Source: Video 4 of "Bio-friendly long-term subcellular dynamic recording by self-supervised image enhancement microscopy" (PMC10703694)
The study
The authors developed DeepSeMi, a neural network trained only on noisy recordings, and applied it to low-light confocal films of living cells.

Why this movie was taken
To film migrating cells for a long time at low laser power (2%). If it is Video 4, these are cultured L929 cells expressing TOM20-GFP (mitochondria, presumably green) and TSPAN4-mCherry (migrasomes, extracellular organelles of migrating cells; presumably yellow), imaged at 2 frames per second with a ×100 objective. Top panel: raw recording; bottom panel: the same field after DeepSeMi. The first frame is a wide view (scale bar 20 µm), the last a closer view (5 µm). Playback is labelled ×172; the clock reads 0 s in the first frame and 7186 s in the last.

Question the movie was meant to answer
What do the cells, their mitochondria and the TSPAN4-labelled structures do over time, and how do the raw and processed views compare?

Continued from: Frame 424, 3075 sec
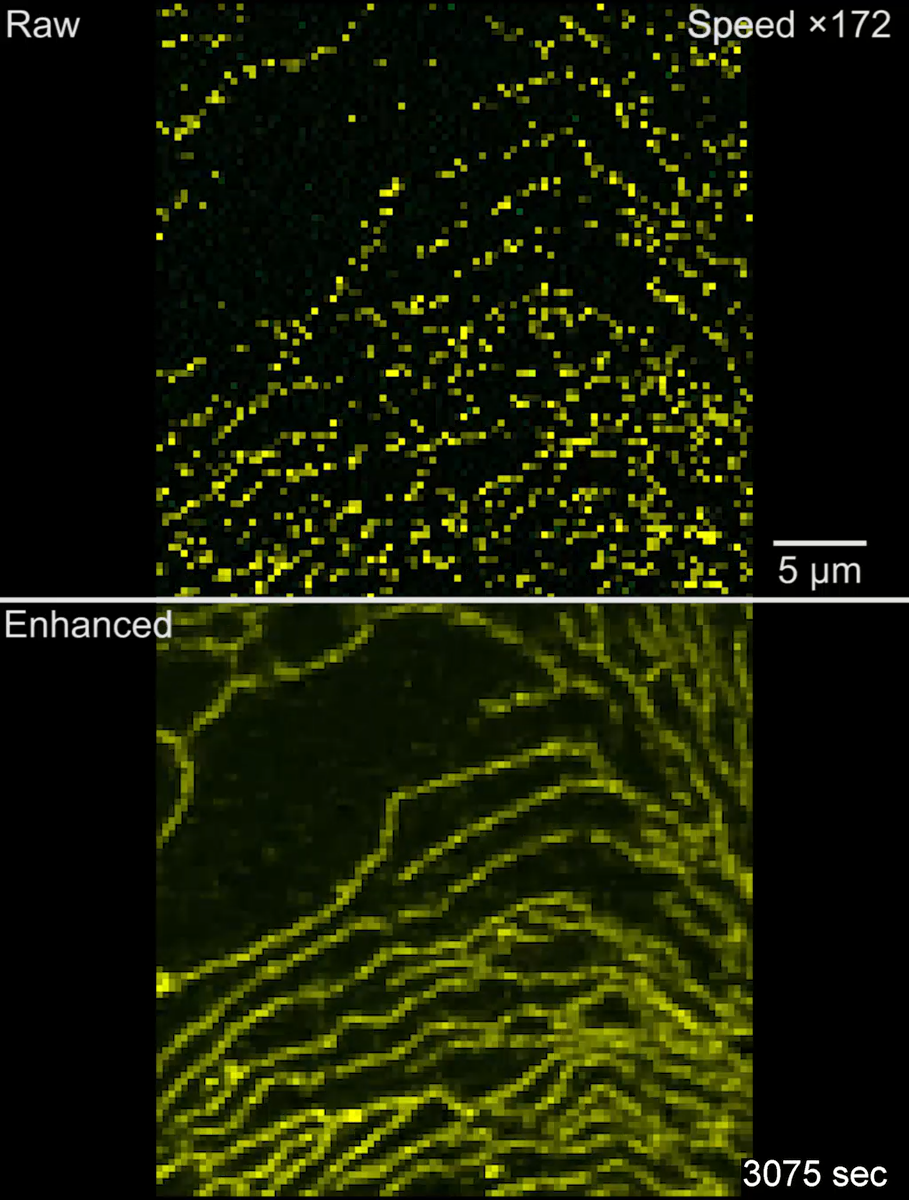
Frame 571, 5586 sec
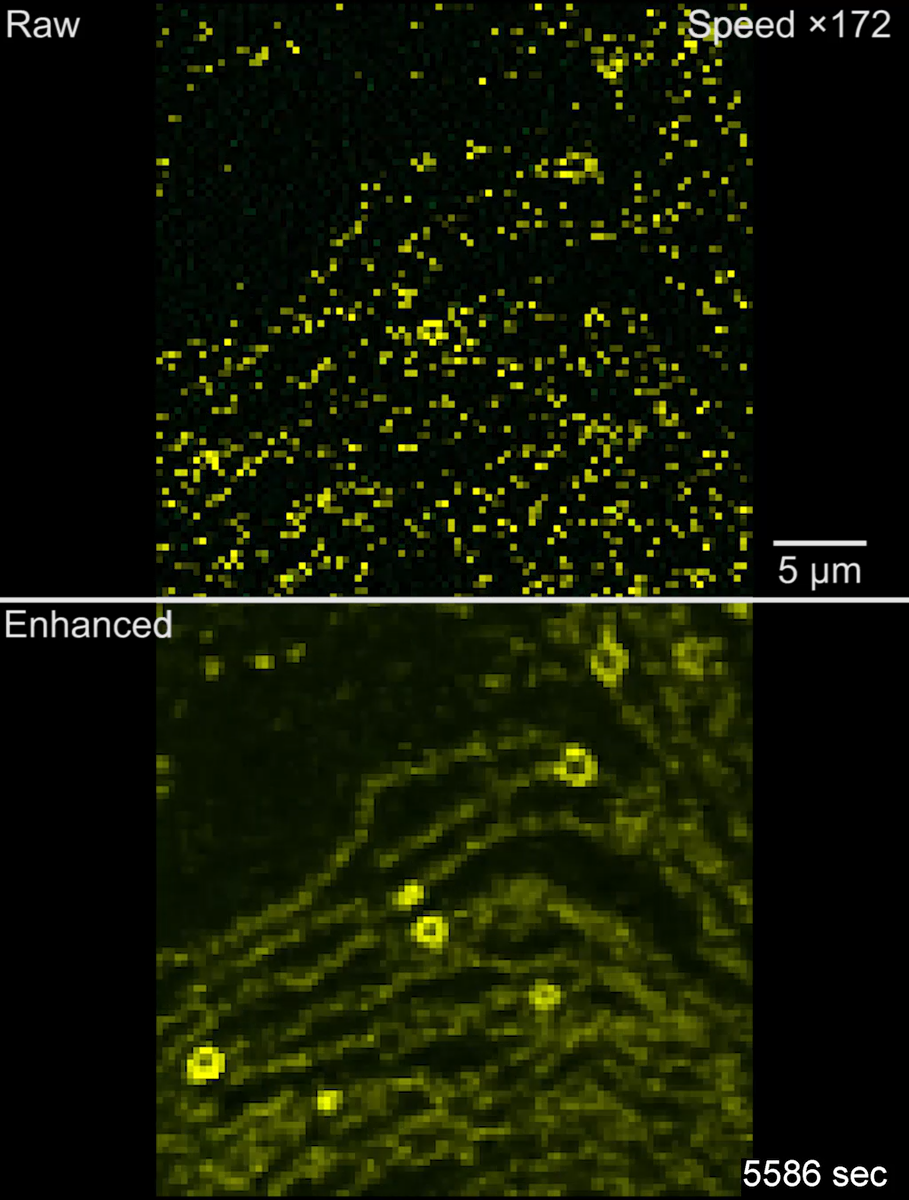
The second cell's old retraction fibres are now making migrasomes. TSPAN4 gathers at a few separate sites and swells there into hollow rings up to about 2 µm wide. One spot, already bright at the printed 3075 s (about 635 s in the wide view), becomes a clear ring by the end. Another appears at the bend of an outer arc by 3900 s, one lower down by about 4726 s, and smaller ones between 5170 and 5586 s (about 3146 s in the wide view). Each holds its site to within about 1–2 µm, so growth probably occurs in place as tetraspanin-rich domains recruit membrane, not by a sudden, fan-wide trigger. The raw view supports the larger rings.

The isolated fibres over the bare area break into rows of puncta, mostly by the printed 3488 s, the same breakage the wide view shows by about 1050 s. Speed and form fit the retractosomes described in other work, beads formed along broken fibres within minutes (PMC11473597), although the beads here cannot be sized. The dense arcs and the kink persist.

The fibres dim meanwhile, consistent with membrane and TSPAN4 draining into migrasomes, though bleaching could contribute. The knot at the kinked fibre's end disappears by 3900 s, so it was not the early swelling I had suggested.

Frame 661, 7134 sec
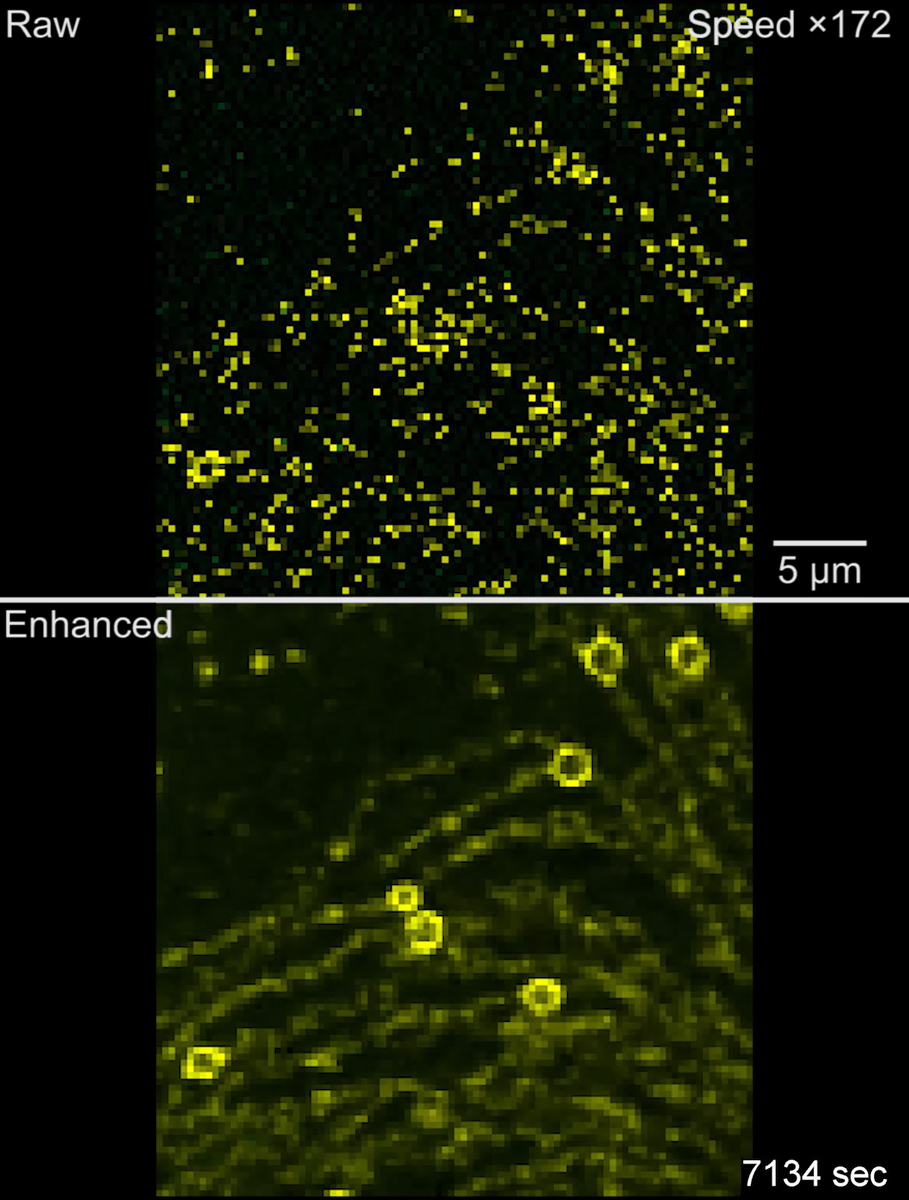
The migrasomes are now maturing on the second cell's retraction fibres, mostly by enlarging at sites already chosen. By the wide view this is about 3150 to 4690 s, not the printed 5586 to 7134 s. The TSPAN4 spot beside the central ring opens into a hollow ring, clearest from the printed 6618 s, and the small ring deeper in the arcs widens to about 2 µm over the same period. A diffuse patch beyond the outer arc is a clear ring by 5827 s. The two central migrasomes come to touch without fusing, their centres still about 2 µm apart.

Not every site succeeds: the lowest bright spot fades between about 5930 and 6450 s, back to the level of the fibres around it, and does not become a ring, so its TSPAN4 domain may have dispersed or its membrane drained elsewhere.

The fibres dim further, and the kinked one looks broken and beaded by 7134 s. Because the patch's total TSPAN4 signal holds nearly steady while young rings brighten, uniform bleaching alone is an unlikely explanation; continued flow of membrane and TSPAN4 into migrasomes fits better. The raw signal supports the larger rings, but not individual fibre breaks.

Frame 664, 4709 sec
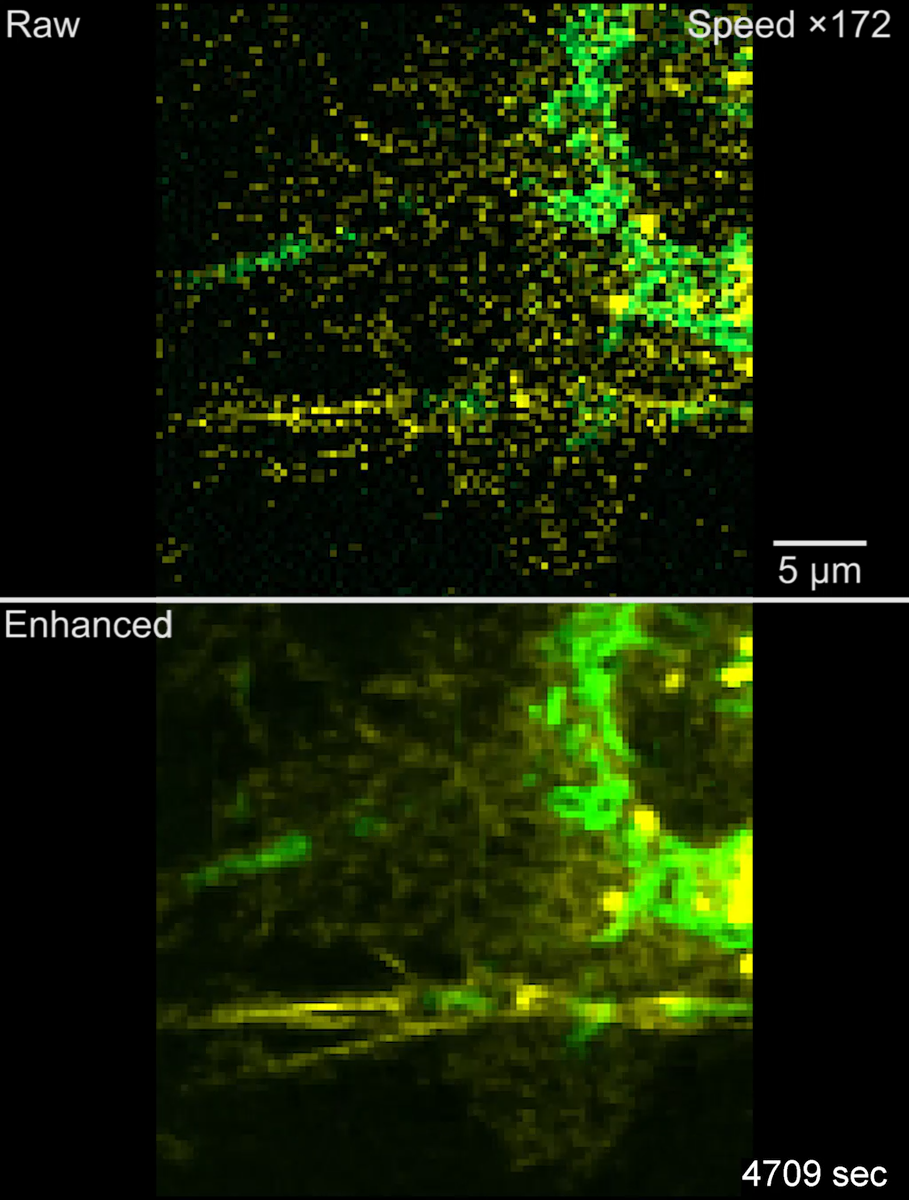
The close-up moves to 4674 s, on a clock that again agrees with the wide view, where the second cell meets the thin TOM20-positive process, and it shows membrane leading the organelles. The cell's lamella, faintly marked by TSPAN4 in its plasma membrane, spreads ahead of the dense perinuclear mitochondria and reappears beyond the process as a triangular protrusion. The cell therefore probably passes over or under the process, although contact and overlap cannot be separated here. Neither lamella nor process visibly advances by 4709 s.

Organelles move faster. A lone mitochondrion in the lamella slides about 1 µm away from the nucleus, probably along microtubules, while a rounded perinuclear cluster opens into a looser form. One TSPAN4 spot, probably an endolysosome, appears to shift about 1 µm nucleus-ward, while another barely moves. The process's own TOM20 segment and neighbouring TSPAN4 spot hold still.

TSPAN4 runs as taut, parallel strands along the process, suggesting that it is under tension. The lamella's meshwork texture is unreliable, since the raw signal there is only scattered dots.

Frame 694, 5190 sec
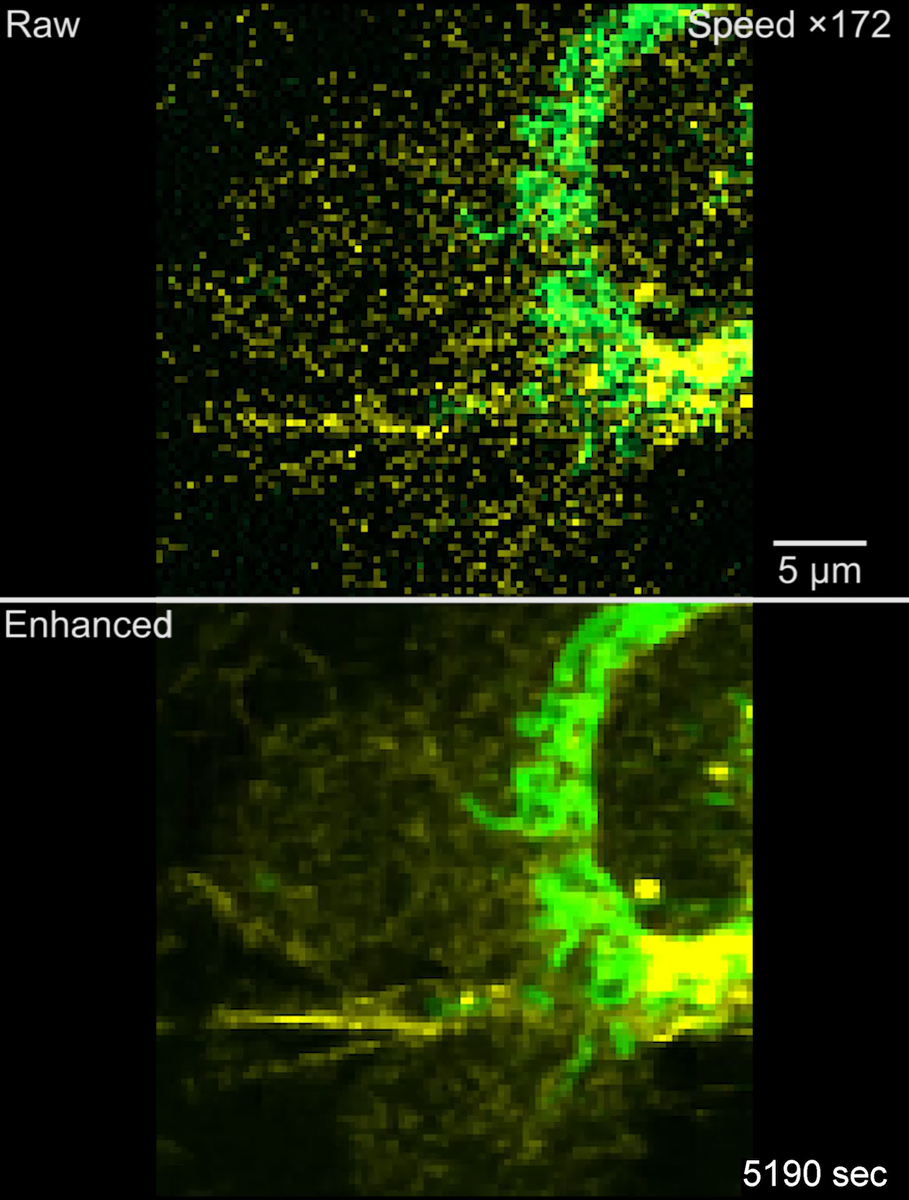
The second cell is shifting its body toward the thin process while retrieving a mitochondrion from its lamella. The nucleus's near edge moves about 5 µm toward the process, mostly before 4950 s. Perinuclear mitochondria follow, and a dense TSPAN4 pool, probably endolysosomal, gathers between nucleus and process from about 5053 s.

The lone mitochondrion's small outward shift did not last. It travels about 11 µm nucleus-ward by 4950 s, while the lamella shows no matching collapse, which favours dynein-driven transport along microtubules. By 5053 s it reaches the perinuclear network and later looks continuous with it; fusion is possible, but close contact would look the same. A small mitochondrial fragment stays behind near the lamella's edge, then fades from view.

Beyond the process, the triangular protrusion widens to roughly twice its breadth. A mitochondrion lies inside it by 4778 s, and tubules extend toward it by 5190 s, strengthening the case that the cell passes over or under the process, whose fibres and TOM20 segment hardly move.

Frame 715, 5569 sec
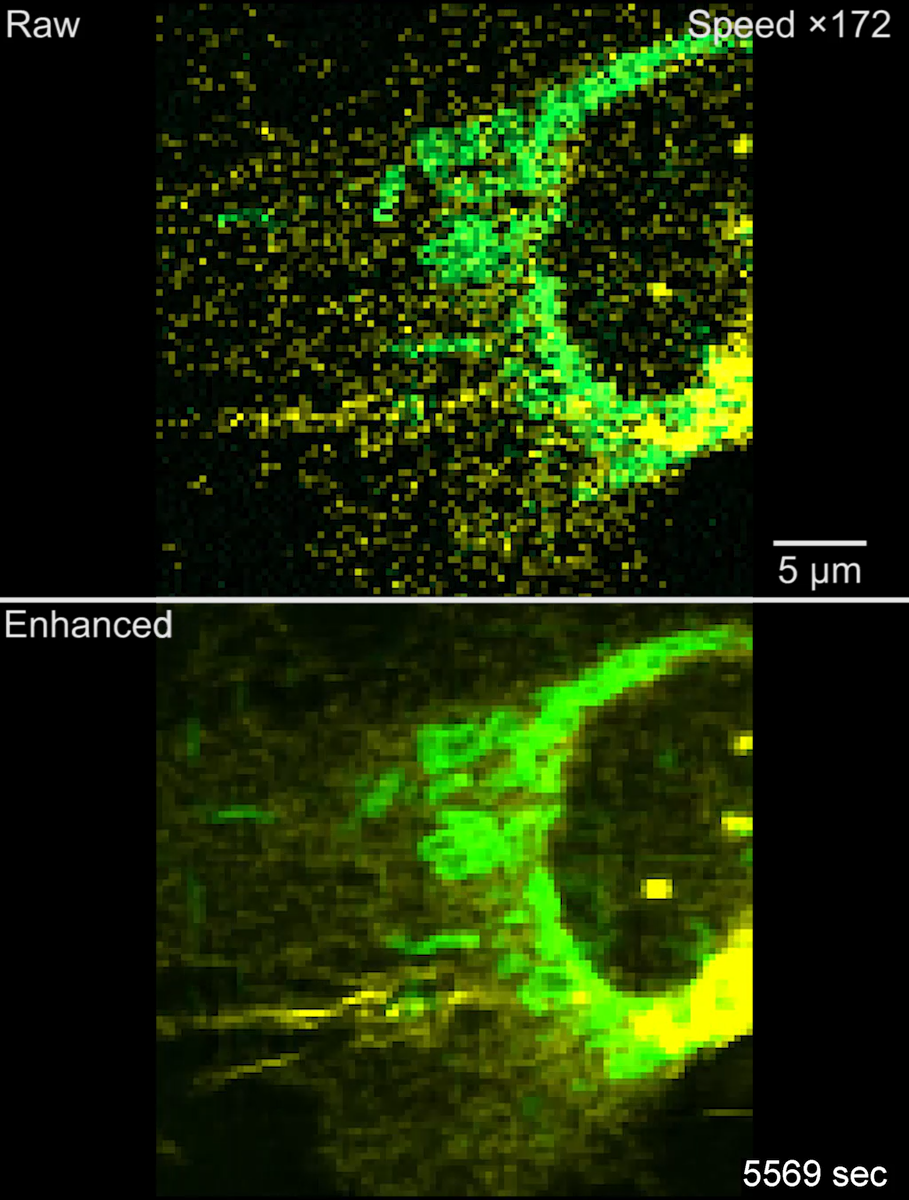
The second cell is turning back toward the fans, and membrane again leads its organelles. The faint TSPAN4-marked lamella passes the edge of this view by about 5397 s, while the dense perinuclear mitochondria loosen mainly afterwards into loops and tubules pushing about 5 µm into it. The nearest nuclear edge advances only 2–3 µm, so they are not simply carried by the nucleus; microtubule transport is likely. By 5569 s separate mitochondria lie farther out, but transport, fission or focus could explain their isolation.

The triangular protrusion gets the opposite treatment. A tubule enters it around 5259 s, yet TOM20 signal there is largely gone by 5397 s although the membrane stays spread, so mitochondrial entry did not commit the cell to that direction.

The nucleus's lower edge moves about 3 µm toward the process, while a TSPAN4 spot over the nucleus barely moves; it is probably an endolysosome above or below the nucleus. The process's fibres rearrange slightly, and its TOM20 segment shifts 1–2 µm.

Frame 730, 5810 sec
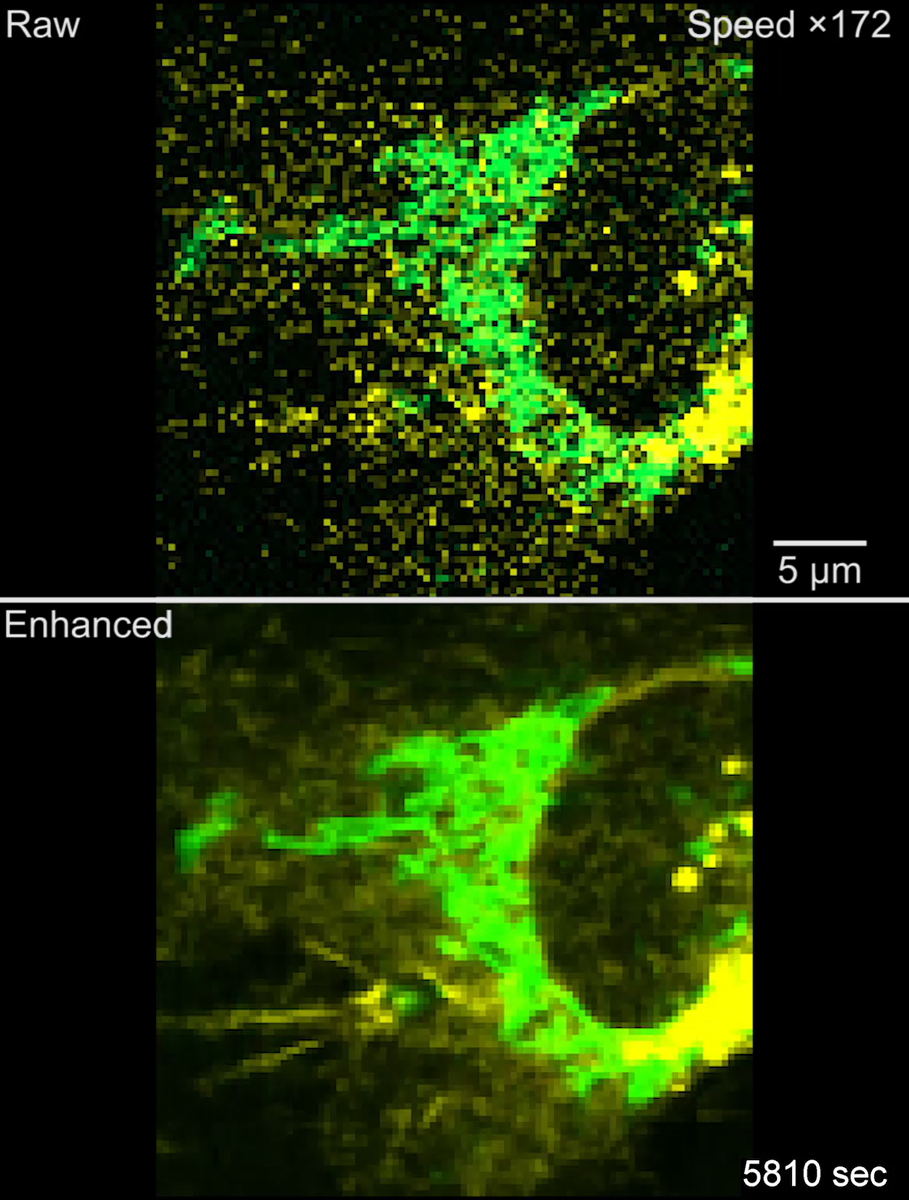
The second cell is now committing its mitochondria to the fan-side lamella and building an extended strand from its perinuclear network. The network first gathers into a broad tuft, without lasting gain before about 5706 s. A tubule then shoots out, its tip advancing about 5 µm by 5810 s, fastest between 5741 and 5775 s at roughly 0.1 µm/s. The nuclear edge moves only about 1 µm that way, so pulling along microtubules, probably by kinesin, fits better than bulk flow. The isolated mitochondrion ahead barely moves until then, and then slides 1–2 µm outward, suggesting a shared track.

Mitochondria meanwhile withdraw at least 7 µm along the nucleus's far rim, mostly by 5706 s, leaving a faint TSPAN4 line; redistribution is likely, though focus could contribute.

The TSPAN4 spot over the nucleus drifts about 1.5 µm opposite to the nuclear edge, supporting an endolysosome above or below it. The process's TOM20 segment stays put, flanked by TSPAN4 where fibres converge, and the triangular protrusion remains spread but mitochondria-free.

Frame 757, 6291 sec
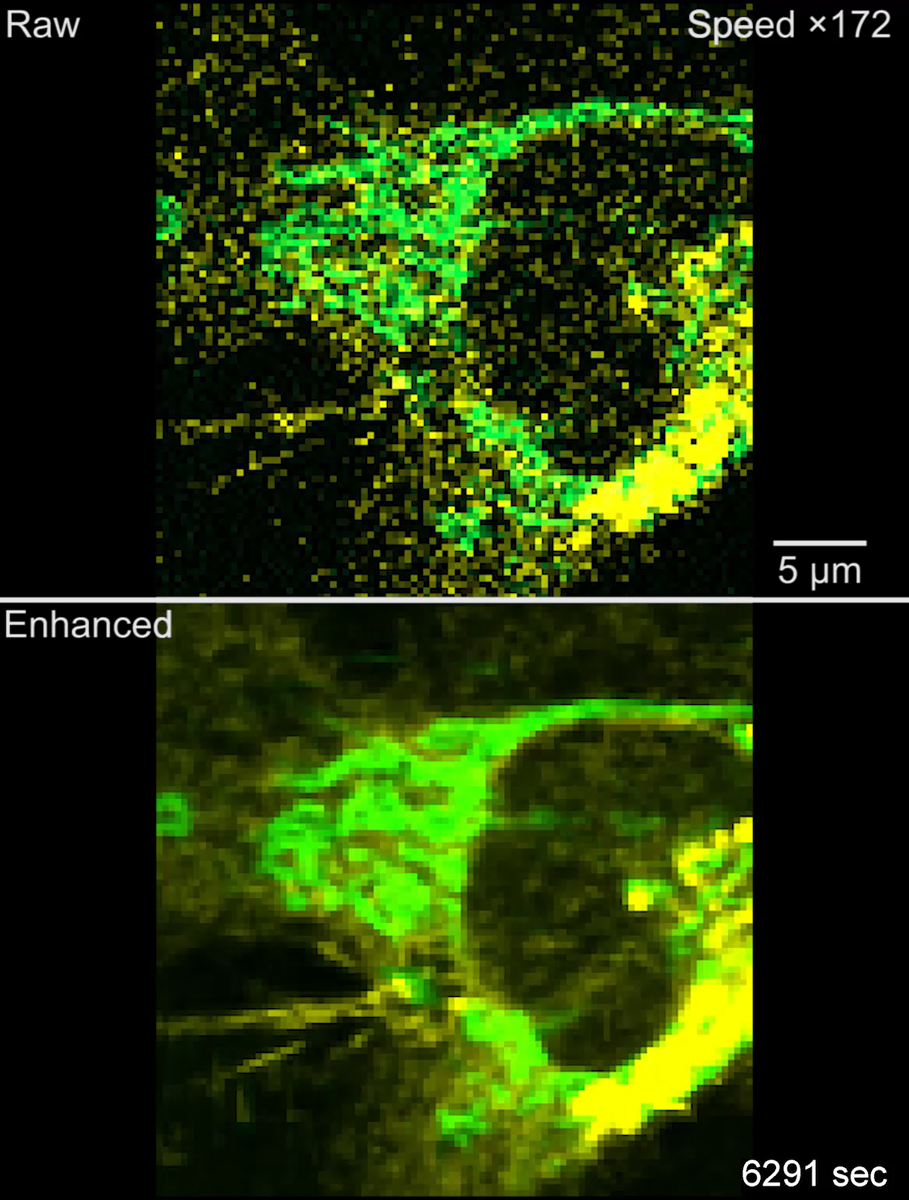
The second cell's nucleus is now catching up with the mitochondria sent toward the fans. Tubules and loops push roughly 3–5 µm farther by about 5982 s, but by 6154 s the network has recoiled almost to its starting reach. The nuclear edge advances nearly 4 µm over the interval, so the mitochondria bunch up ahead of it. The strand was thus an exploratory extension rather than a commitment; retrograde transport or loss of anterograde pull could explain the recoil. The isolated mitochondrion stays ahead.

The process's TOM20 segment hardly moves, so the nucleus closes on it. From about 6154 s the mitochondrial band between them thins and then parts, probably displaced where cell and process press together. TSPAN4 puncta collect on the nucleus's trailing side.

Mitochondria also re-enter the triangular protrusion, a tubule first and later a separate fragment. The far-rim strand is back by 5913 s, so its earlier loss was brief, and a focus change is more plausible than I allowed.

